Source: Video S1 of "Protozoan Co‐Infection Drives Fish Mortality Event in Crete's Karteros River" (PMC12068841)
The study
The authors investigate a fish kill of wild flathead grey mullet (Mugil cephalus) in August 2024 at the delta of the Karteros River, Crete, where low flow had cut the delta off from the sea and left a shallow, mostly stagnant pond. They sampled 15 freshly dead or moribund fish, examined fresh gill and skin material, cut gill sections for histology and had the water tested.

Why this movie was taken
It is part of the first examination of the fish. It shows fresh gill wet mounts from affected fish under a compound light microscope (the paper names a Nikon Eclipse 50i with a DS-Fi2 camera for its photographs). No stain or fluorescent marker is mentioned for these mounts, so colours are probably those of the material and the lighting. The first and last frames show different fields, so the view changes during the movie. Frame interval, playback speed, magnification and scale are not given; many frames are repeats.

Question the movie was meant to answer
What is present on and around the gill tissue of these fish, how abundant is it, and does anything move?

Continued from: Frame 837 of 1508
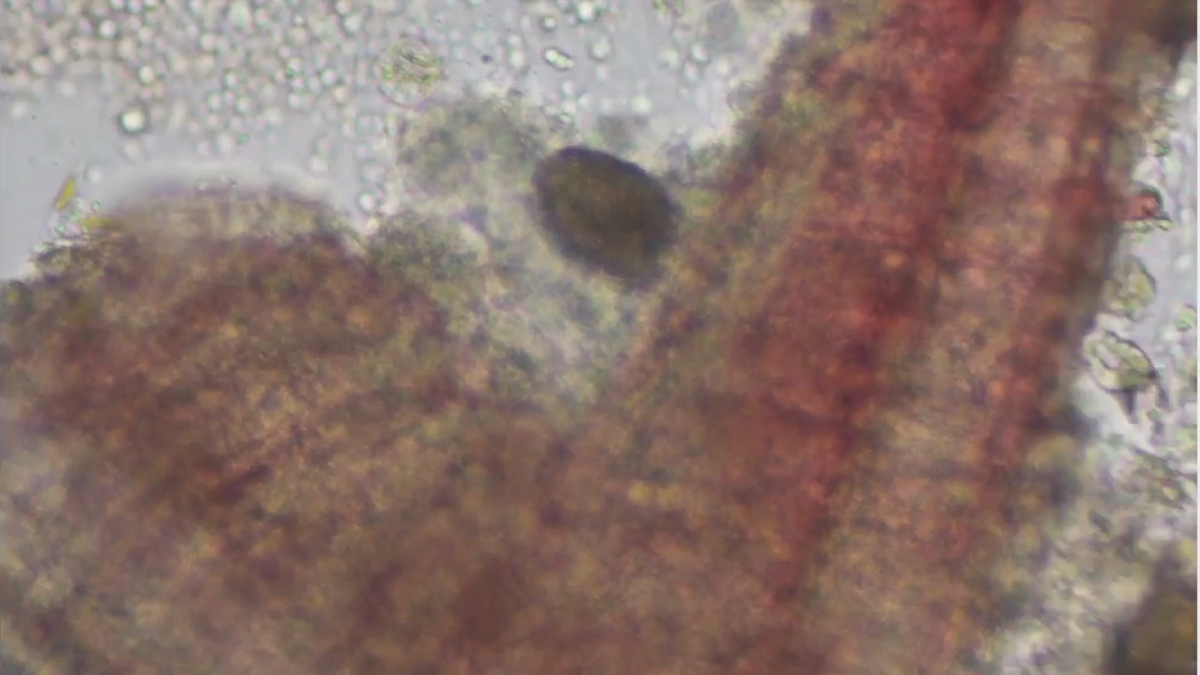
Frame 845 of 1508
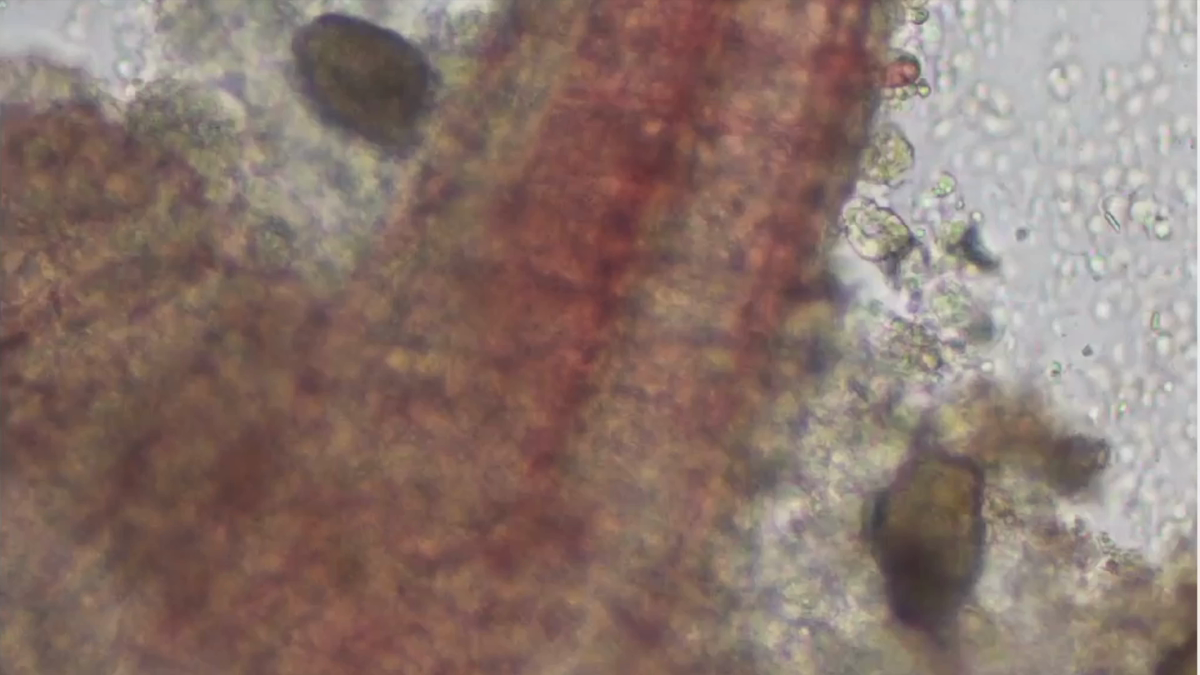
The outer flank of this filament is coated too: loose granular material, probably mucus with shed epithelium, fills the space beside it and holds a brown body. Seen whole, this body is angular, with a dark narrow end and a crumbly brown strand running off its other end. Those features suit packed detritus better than the smooth ovoids seen elsewhere on this gill, although a compressed *Amyloodinium* trophont with debris over it cannot be excluded and no stalk is resolved.

Beside the filament, the creased oval cells and the dark tags next to one of them keep their places as the stage slides. The slide and a growing sharpness hide whether the creased cells still beat in place. A small red knob on the flank, with tiny round cells beneath, stays put; it may be blood caught at a damaged lamellar edge. The fluid beyond holds scattered blood-sized ovals and a few thin rods, perhaps diatoms, all drifting only with the field.

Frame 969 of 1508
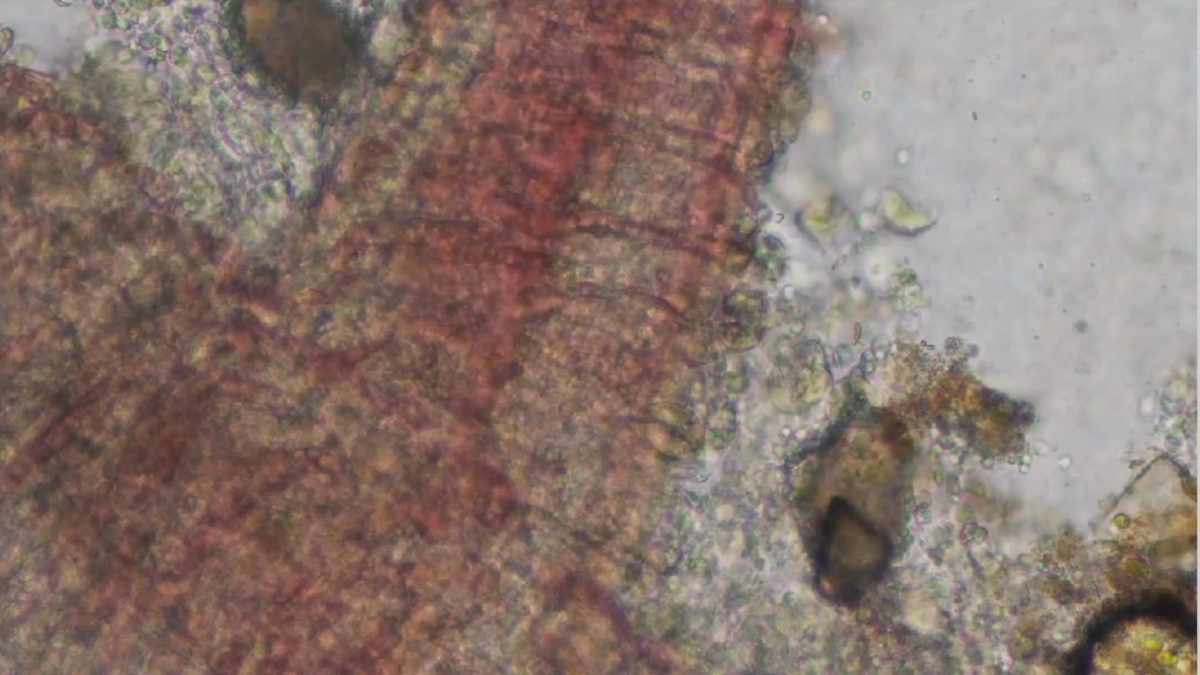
The creased cells beside the outer flank are alive, moving in place next to motionless detritus. While stage and focus are steady, one changes its outline continually and its neighbour goes from spiky to rounded, yet neither travels. Later the neighbour becomes crescent-shaped at similar focus, and a round cell seated on the lamellar edge proves to shimmer too. The tissue and the brown bodies hardly change, so neither a current nor refocusing explains it. Beating cilia on a trichodinid would, though none are resolved.

The angular brown body is probably detritus. As focus passes deeper, its narrow end resolves into a hard, sharp-cornered inclusion, probably a mineral grain, continuous with a crumbly brown strand. Further angular material and yellow-green microalgae lie nearby, so mucus on this gill is probably trapping pond sediment, although some could have entered at sampling. The smooth brown cell in the cleft keeps its oval form, so the *Amyloodinium* guess for cells like it stands.

Around it, the pale cleft material resolves into packed small round cells, probably shed epithelium or blood cells held in mucus. The filament's cross-banding sharpens, and its blood streak stays fixed, without visible flow.

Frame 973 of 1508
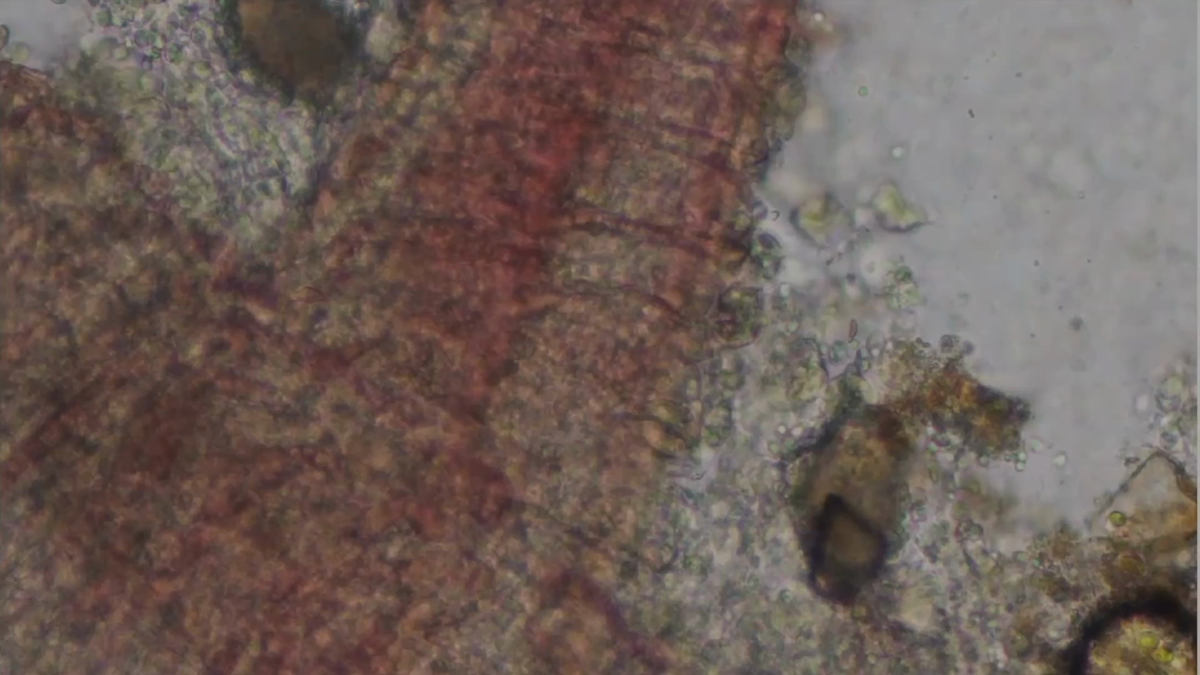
The creased cell beside the outer flank is probably alive and turning in place. Over these few frames its crescent profile rises into a peaked cap on a dark, curved base with one pointed edge, while the adjacent cell clump, the tiny rod and the small green alga shift together by only a small amount. Focus is nearly constant and the light merely dims, so neither refocusing nor a current explains this well. It strengthens the case for self-driven movement made in the last note.

A cap on a broad rim that looks different at each angle would suit a trichodinid, which in other work spins by beating cilia around its adhesive disc. No cilia or denticles are resolved here, so a flexing cell of another kind remains possible.

The brown cell in the cleft, the mineral-bearing detritus and the packed small cells stay put, and the blood streak shows no flow. Movement therefore seems confined to the creased cells, in keeping with two different organisms on this gill.

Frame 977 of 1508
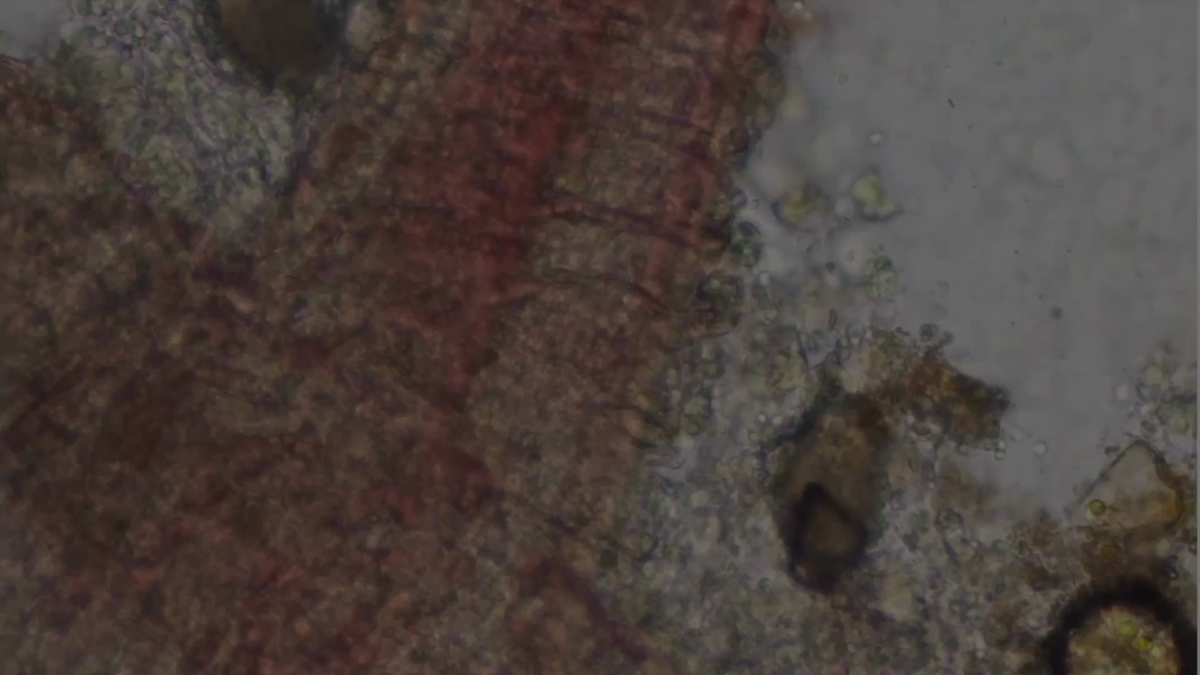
The creased cells beside the outer flank go on moving in place, while everything else against the gill stays together as one still assembly. The one with the peaked outline narrows and rises a little further, and its neighbour nearer the filament changes as well, yet both only shift along with the adjacent cell clump and mineral-bearing detritus, whose own form does not alter. Movement that continues without travel in two neighbouring cells modestly supports the trichodinid guess, though no cilia are resolved. The dimming affects the whole field and says nothing about the tissue.

A little more of the debris beyond the flank comes into view, including a clear, straight-edged plate, probably a mineral grain, with a small yellow-green microalga beside it. The thick-rimmed body nearby, with yellow-green contents, could be another grain, an air bubble or an algal cell mass. This supports the idea of trapped pond sediment, although its source remains uncertain. The brown cell in the cleft stays intact, and the blood streak shows no flow.

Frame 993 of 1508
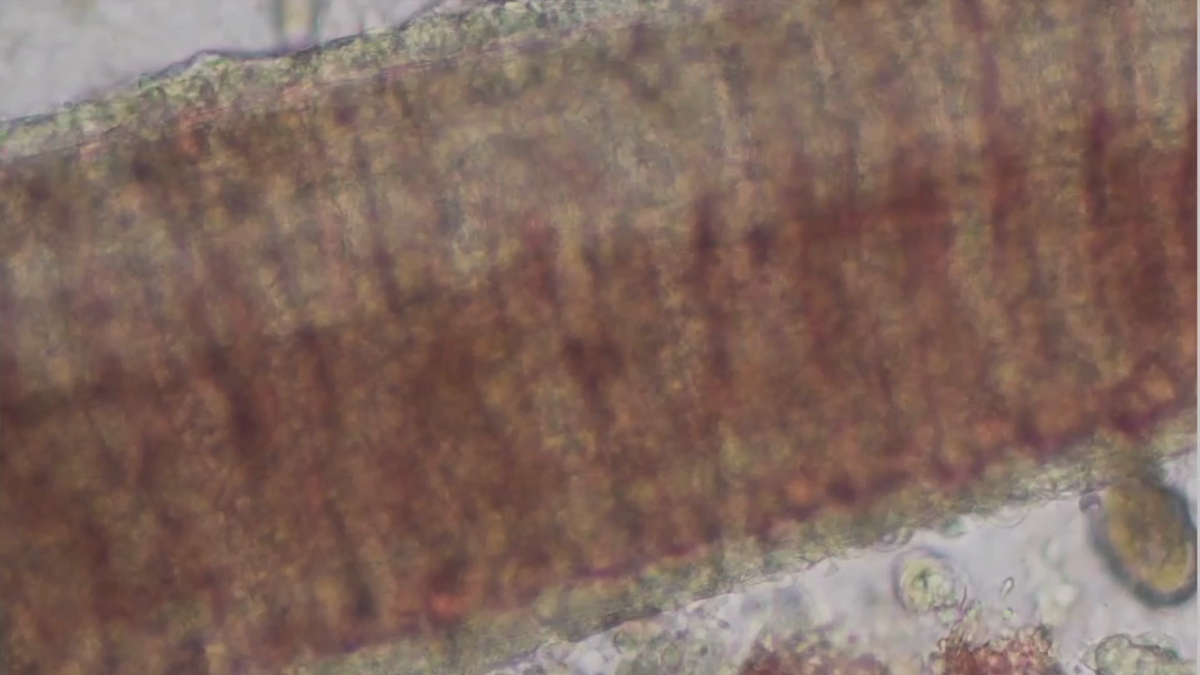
The movie cuts to another gill field, perhaps from a different piece or fish, so nothing here follows in time from the earlier cells. This filament keeps its regular lamellar banding, and blood is concentrated in one half and in spots along one edge, with no visible flow. A continuous pale cellular layer borders both edges. It could be epithelium thickened by irritation, which in other fish can fill the spaces between lamellae and slow gas exchange, but normal filament-edge epithelium or coverslip flattening could look the same.

A large yellow-brown, granular ovoid lies against one edge, recalling the earlier brown cells. Finding one in a new field suggests they are widespread, and its position fits an attached *Amyloodinium* trophont, though no stalk is resolved. The nearby round, pale-rimmed cell with yellow-green contents may be an alga or another protist. Grainy red clumps beyond it are probably massed blood cells or neighbouring lamellae. Nothing moves over these few frames.

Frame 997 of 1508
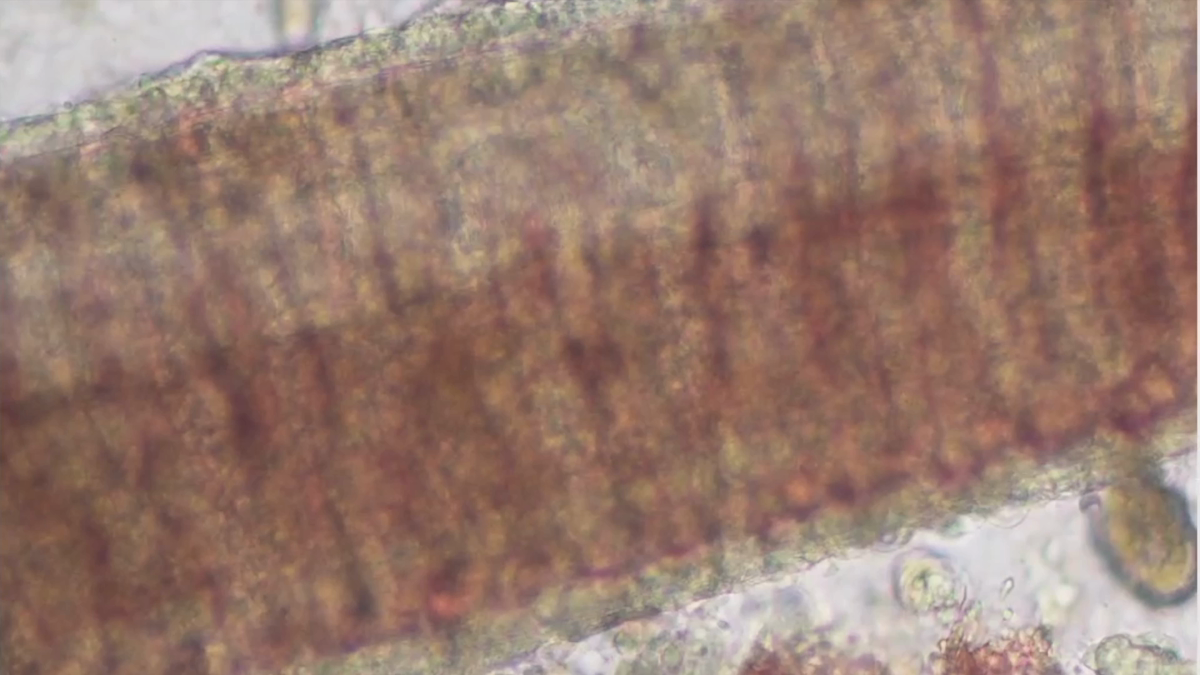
This gill field did not visibly change: the tissue, the brown ovoid at its edge and the rimmed round cell beside it all keep their shape and place while the light only brightens. Blood stays in the same lamellar bands and edge spots, as expected in excised tissue without circulation. The rimmed cell keeps its contents in the same arrangement and neither turns nor travels, unlike the creased cells seen earlier. So short a stillness cannot tell whether it is a resting protist, an alga or a host cell, nor whether the ovoid is anchored.

The epithelial border bears a few thin, clear, curved outlines and a small round body where it meets the ovoid. These may be blebs or lifting surface cells, which would fit epithelium in poor condition, but death of the tissue after sampling or mucus could produce them too.

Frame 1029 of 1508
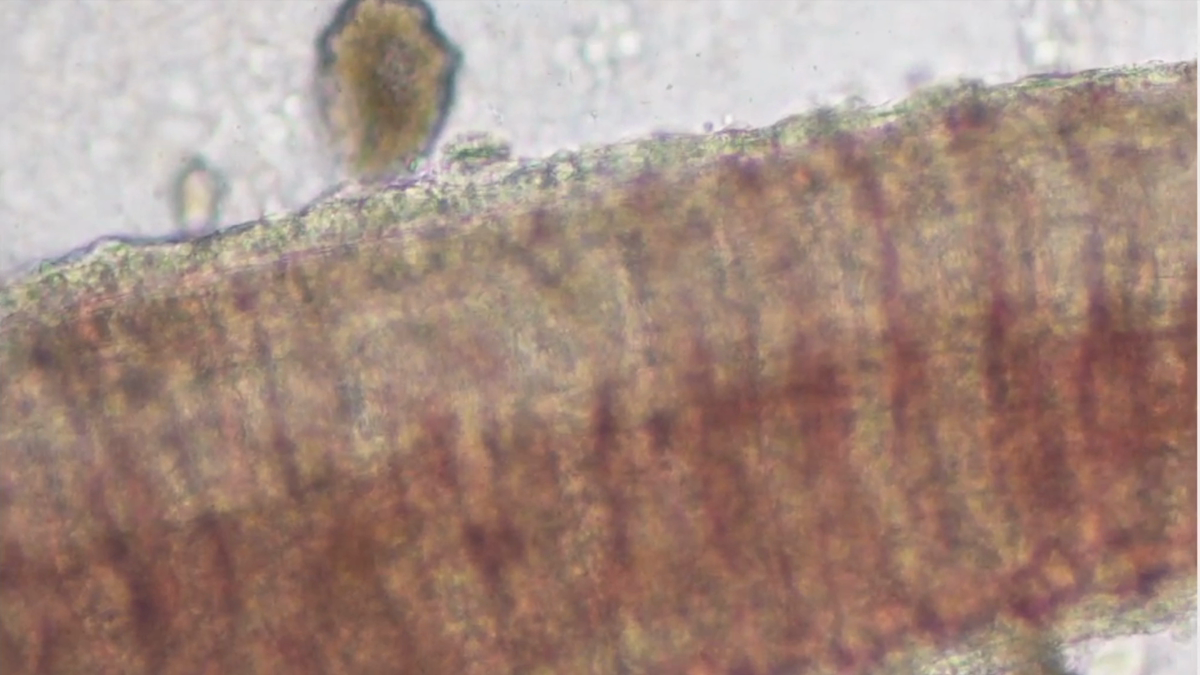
Both edges of this filament now prove to carry large brown bodies, so colonisation here is not confined to one side. As the stage exposes the opposite margin, a granular, yellow-brown body comes into view standing out from the gill, its narrower end on the epithelium and its broad end in the fluid. The ovoid on the first edge also meets the tissue end-on, and each keeps its contact as the field slides. This repeated orientation favours attachment over chance settling and modestly strengthens the *Amyloodinium* trophont guess; in other fish, that parasite anchors by one pole and feeds on the epithelial cells. The new body's slightly jagged outline leaves packed detritus possible, and no stalk is resolved.

A much smaller, pale-centred oval projects from the same margin, perhaps a younger trophont or another sessile protist. Right beside the brown body, a low domed body with a dense bar sits on the epithelium; it could be an attached cell, perhaps of the grooved kind, or lifting epithelium. The slide hides whether it moves, the brown bodies do not move by themselves, and the blood bands stay fixed.

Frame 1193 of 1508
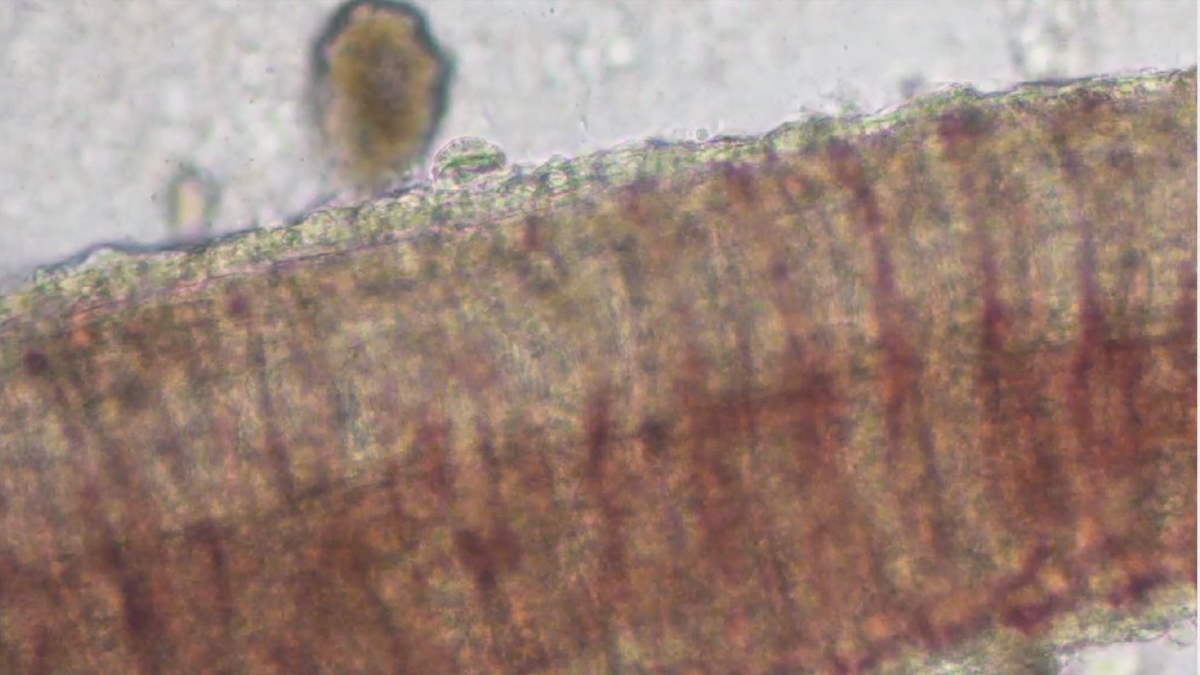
A second, living occupant sits on the gill right beside the large brown body and moves throughout: a single domed cell, its flat side on the epithelium. A fine, clear outline and a dense bar across its interior emerge as focus settles, along with the rounded surface cells beneath it. While the view then stays fixed, the dome's texture, its bar and the foot of its rim keep changing from moment to moment, although the tissue, the brown body and the small oval do not. It neither glides nor leaves its seat, so it beats or turns in place. A dome seated and moving this way suits a trichodinid seen from the side, with the bar perhaps its nucleus or its disc on edge, and makes a swollen epithelial cell unlikely. It ties this field to the grooved cells of the first one. No cilia or denticles are resolved.

The brown body blurs as this margin sharpens, so it lies at least partly at another depth; its end-on contact is less certain than I suggested, and this view cannot strengthen the *Amyloodinium* guess. The blood-filled bands sharpen but stay fixed, with no visible flow.

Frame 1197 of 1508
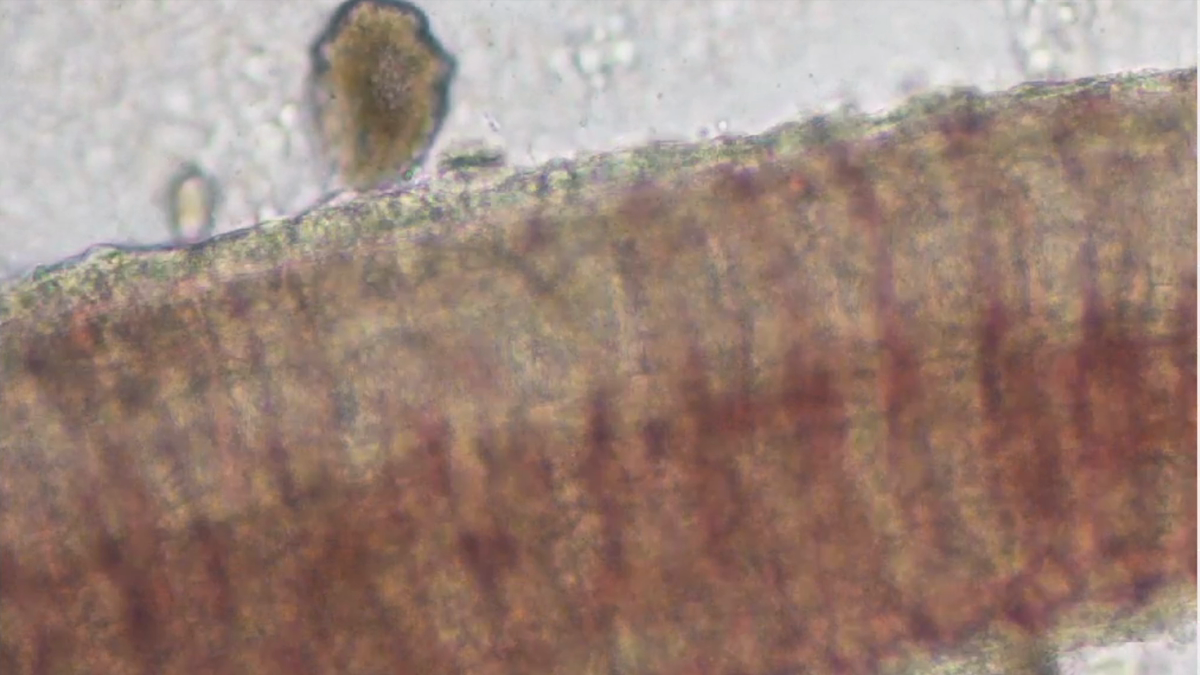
The large brown body probably does meet the gill by its narrower end, so the doubt raised in my last note can be eased. As the focus moves to its level, its dark outline and granular interior sharpen, and the epithelial edge beneath its tapered base stays fairly clear, which places the two at similar depth. The smaller pale-centred oval sharpens at the same level and also stands end-on against the margin. Two bodies of different size seated the same way would suit *Amyloodinium* trophonts at different stages of growth, since in other fish they enlarge while anchored and feeding. No stalk or rhizoids are resolved, and the large body's uneven outline still allows for packed detritus.

The domed neighbour fades to its dense bar because it lies at another depth; it has not left or flattened, and refocusing hides whether it still beats. The brown body and oval stay put, and the blood bands blur in place without visible flow.

